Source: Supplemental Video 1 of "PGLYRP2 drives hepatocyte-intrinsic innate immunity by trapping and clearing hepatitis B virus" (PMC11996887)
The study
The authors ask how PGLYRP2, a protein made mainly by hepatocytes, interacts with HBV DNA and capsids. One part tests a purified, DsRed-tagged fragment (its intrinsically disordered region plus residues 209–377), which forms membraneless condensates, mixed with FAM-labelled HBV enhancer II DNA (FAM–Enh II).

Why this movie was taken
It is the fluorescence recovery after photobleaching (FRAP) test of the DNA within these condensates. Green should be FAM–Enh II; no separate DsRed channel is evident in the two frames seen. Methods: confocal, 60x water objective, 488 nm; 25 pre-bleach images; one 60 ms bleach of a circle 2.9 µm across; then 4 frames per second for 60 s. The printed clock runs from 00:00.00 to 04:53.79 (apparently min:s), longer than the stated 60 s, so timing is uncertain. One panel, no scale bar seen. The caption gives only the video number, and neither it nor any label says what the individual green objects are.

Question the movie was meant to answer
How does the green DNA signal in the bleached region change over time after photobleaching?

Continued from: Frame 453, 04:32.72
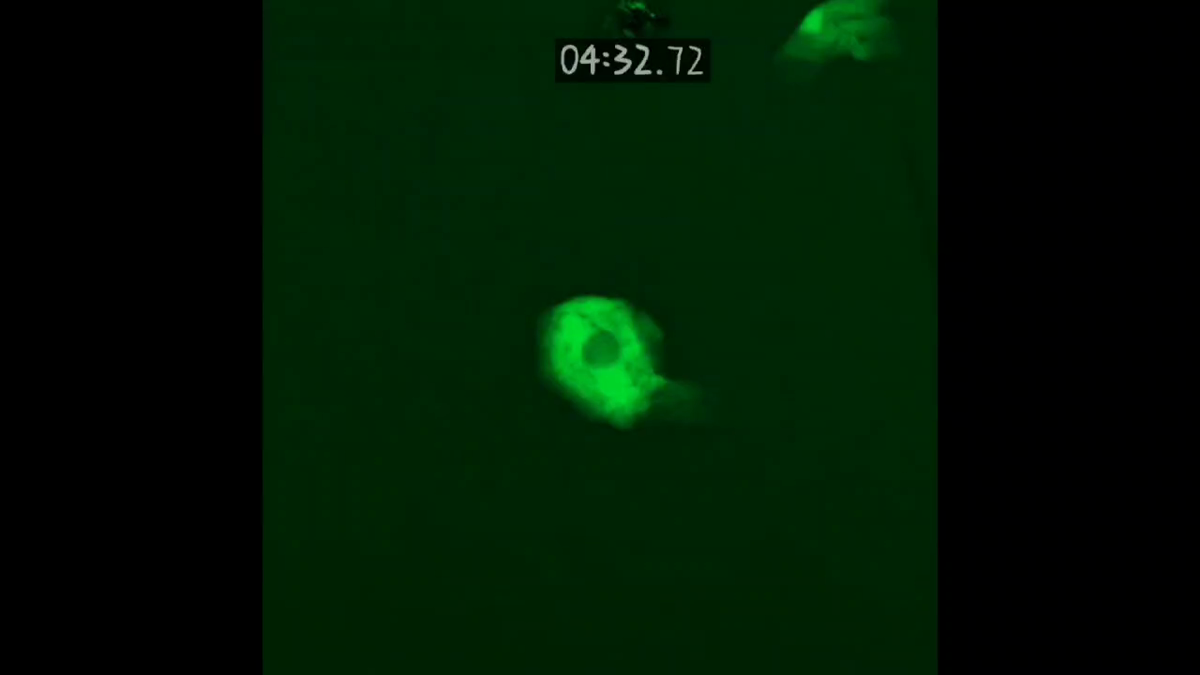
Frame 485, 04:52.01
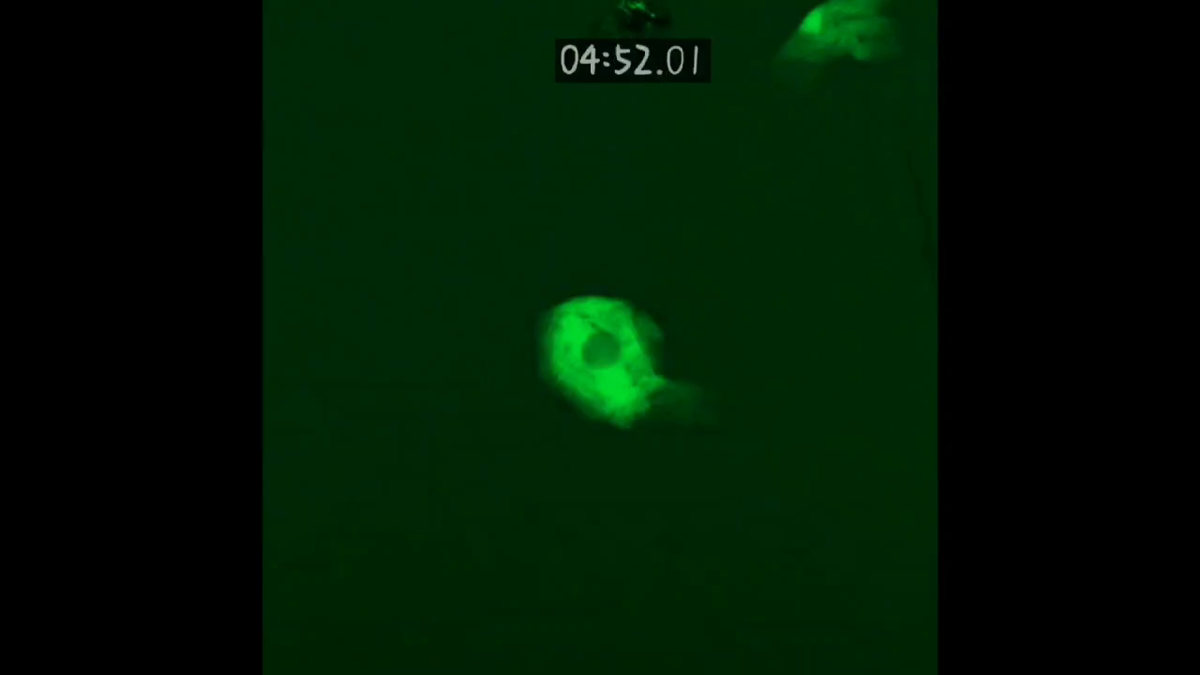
The bleached circle has stopped gaining signal: over these 19 clock seconds it stays level, about 272 clock seconds after it became fully dark, well below its surroundings and still sharp-rimmed. The narrow streak and both bodies also persist, and a brief mottling of the solution is encoding on top of its slow overall brightening.

One timing point needs correcting: the 02:49.53 note allowed one image per video frame, but the movie has roughly 490 clock-stamped frames against about 265 described in the methods, so that match is doubtful. If the movie is a stretched 60 s recovery, the rim-based limit of roughly 0.001 µm² per second for sideways movement still roughly holds.

For the question asked, the DNA signal recovers only in part: the circle has regained about three tenths of what the bleach removed, late, evenly and with a sharp rim, and a focus change may account for some or all of it. The condensate probably holds most DNA in a gel-like or solid-like state, but the PGLYRP2 fragment's own mobility remains unknown.

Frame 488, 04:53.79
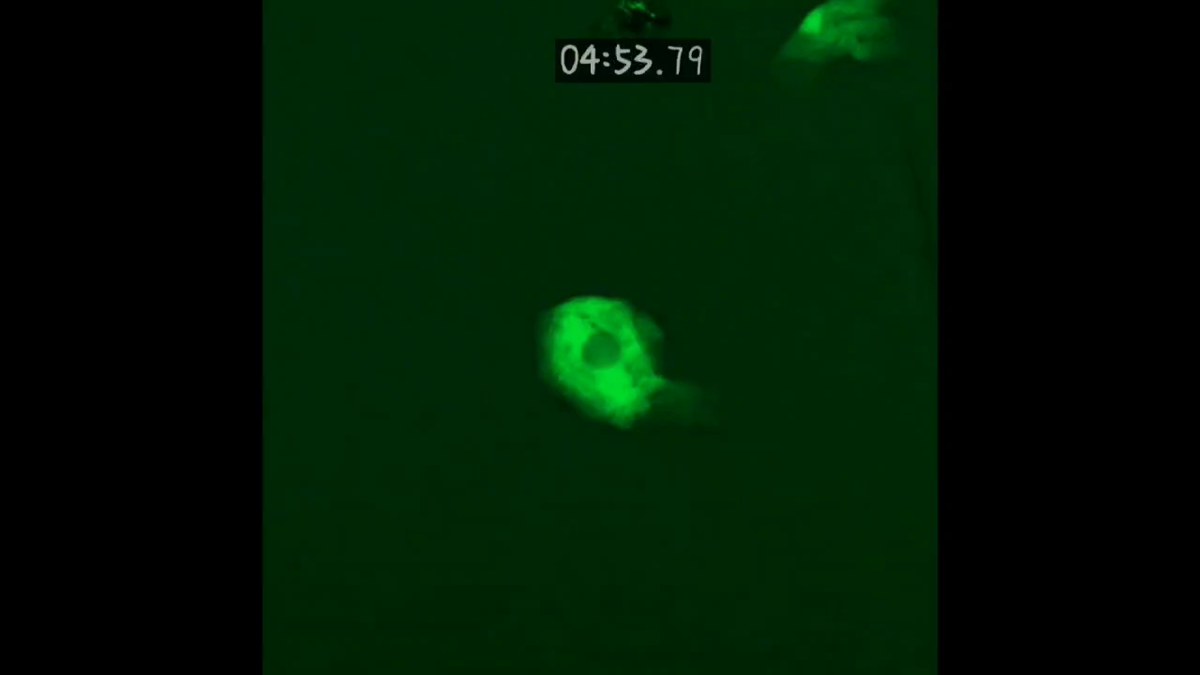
The enhancer DNA did not visibly move over these last two clock seconds. The bleached circle remains dimmer than its surroundings and sharp-rimmed, about 274 clock seconds after it became fully dark, with its partial gain in signal neither growing nor fading. The narrow streak, paler than just after the bleach, and the outlines of both bodies persist.

So short an interval adds almost nothing to the case for held DNA, but the end of the movie does fix how far that case reaches. DNA exchange was tested at one spot in one condensate. The second body was never visibly bleached, yet one patch of it is now far brighter than at the start, so some brightening occurs without any bleach to recover from. Its irregular shape suggests arrested material without showing that its own DNA is immobile. Bleaching several bodies, and the dimmer lobe here, would show whether PGLYRP2 condensates generally hold enhancer DNA this way or whether this is an unusually solid one.

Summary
PGLYRP2's disordered fragment probably holds HBV enhancer II DNA through many weak contacts, but only the DNA's FAM signal is evident, so the protein must be inferred. At 00:00.00 the DNA is concentrated in an irregular body, presumably a condensate, with little in solution. The bleach darkens a circle in four steps and is complete by 00:19.87.

For about two clock minutes the circle gains almost nothing beyond what unbleached material does, as expected if most DNA is held in a gel- or solid-like network. It then brightens, mainly between about 02:24 and 03:26, and levels off after about four minutes. By 04:53.79 it has regained roughly three tenths of the lost signal. It fills evenly and its rim stays sharp, so DNA does not visibly spread in sideways; sideways diffusion is probably below about 0.001 µm² per second.

Over the same period the solution brightens steadily, the dark streak pales, the dimmer lobe loses contrast against the solution, and a bright patch grows in the unbleached second body. Slow DNA exchange, focus drift and display changes could all contribute.

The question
After bleaching, the DNA signal in the circle falls to about three tenths of its starting level, stays near there, then recovers late and partially. Measured against unbleached condensate and corrected for the rising background, about 5% of the loss is regained by 01:41.37, about 11% by 02:47.74, about a quarter by 03:46.22 and about 30% at the end. Most DNA therefore appears immobile on this timescale.

The movie answers this only partly. Changing display scale alone cannot explain the gain: the circle overtakes a faint shoulder of the condensate that was brighter just after the bleach, and only about 4% of unbleached material of the same starting brightness gained as much. But mobile DNA should return fastest at once, not after a delay, so a focus shift toward less bleached layers is a real alternative. The percentages come from compressed display values and should be read as rough. Raw intensities, focus lock and a reliable clock are needed for a mobile fraction.

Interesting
1. The condensates look irregular and folded, and the main body does not round up. In HP1α condensates, 147-base-pair DNA gives droplets that round within about a second, while 9-kilobase DNA arrests them (PMC7932698), so short DNA alone would not explain this. DNA may crosslink PGLYRP2 into a gel, or the material may be an aggregate. I am moderately confident that it does not flow freely, but unsure why. Bleaching DsRed and FAM separately, varying condensate age and adding DNase would help separate these.

2. The circle brightens evenly with a sharp rim. If this is DNA, it probably exchanges through the depth of the condensate, perhaps with the solution, rather than sideways. The solution's own slow brightening would fit DNA release; free DNA would spread quickly, so the lack of a halo does not exclude it. My confidence is low, because focus drift and display rescaling fit too. Raw intensities, z-stacks and an unbleached control could test this.

3. A patch in the never-bleached second body brightens gradually through much of the movie and stands out by 03:26.29, while the main body's streak pales. DNA could be rearranging locally within a largely arrested network. My confidence is low, since a focal shift could expose different layers. Focus-locked three-dimensional imaging and tracking of single labelled DNA molecules could test this.

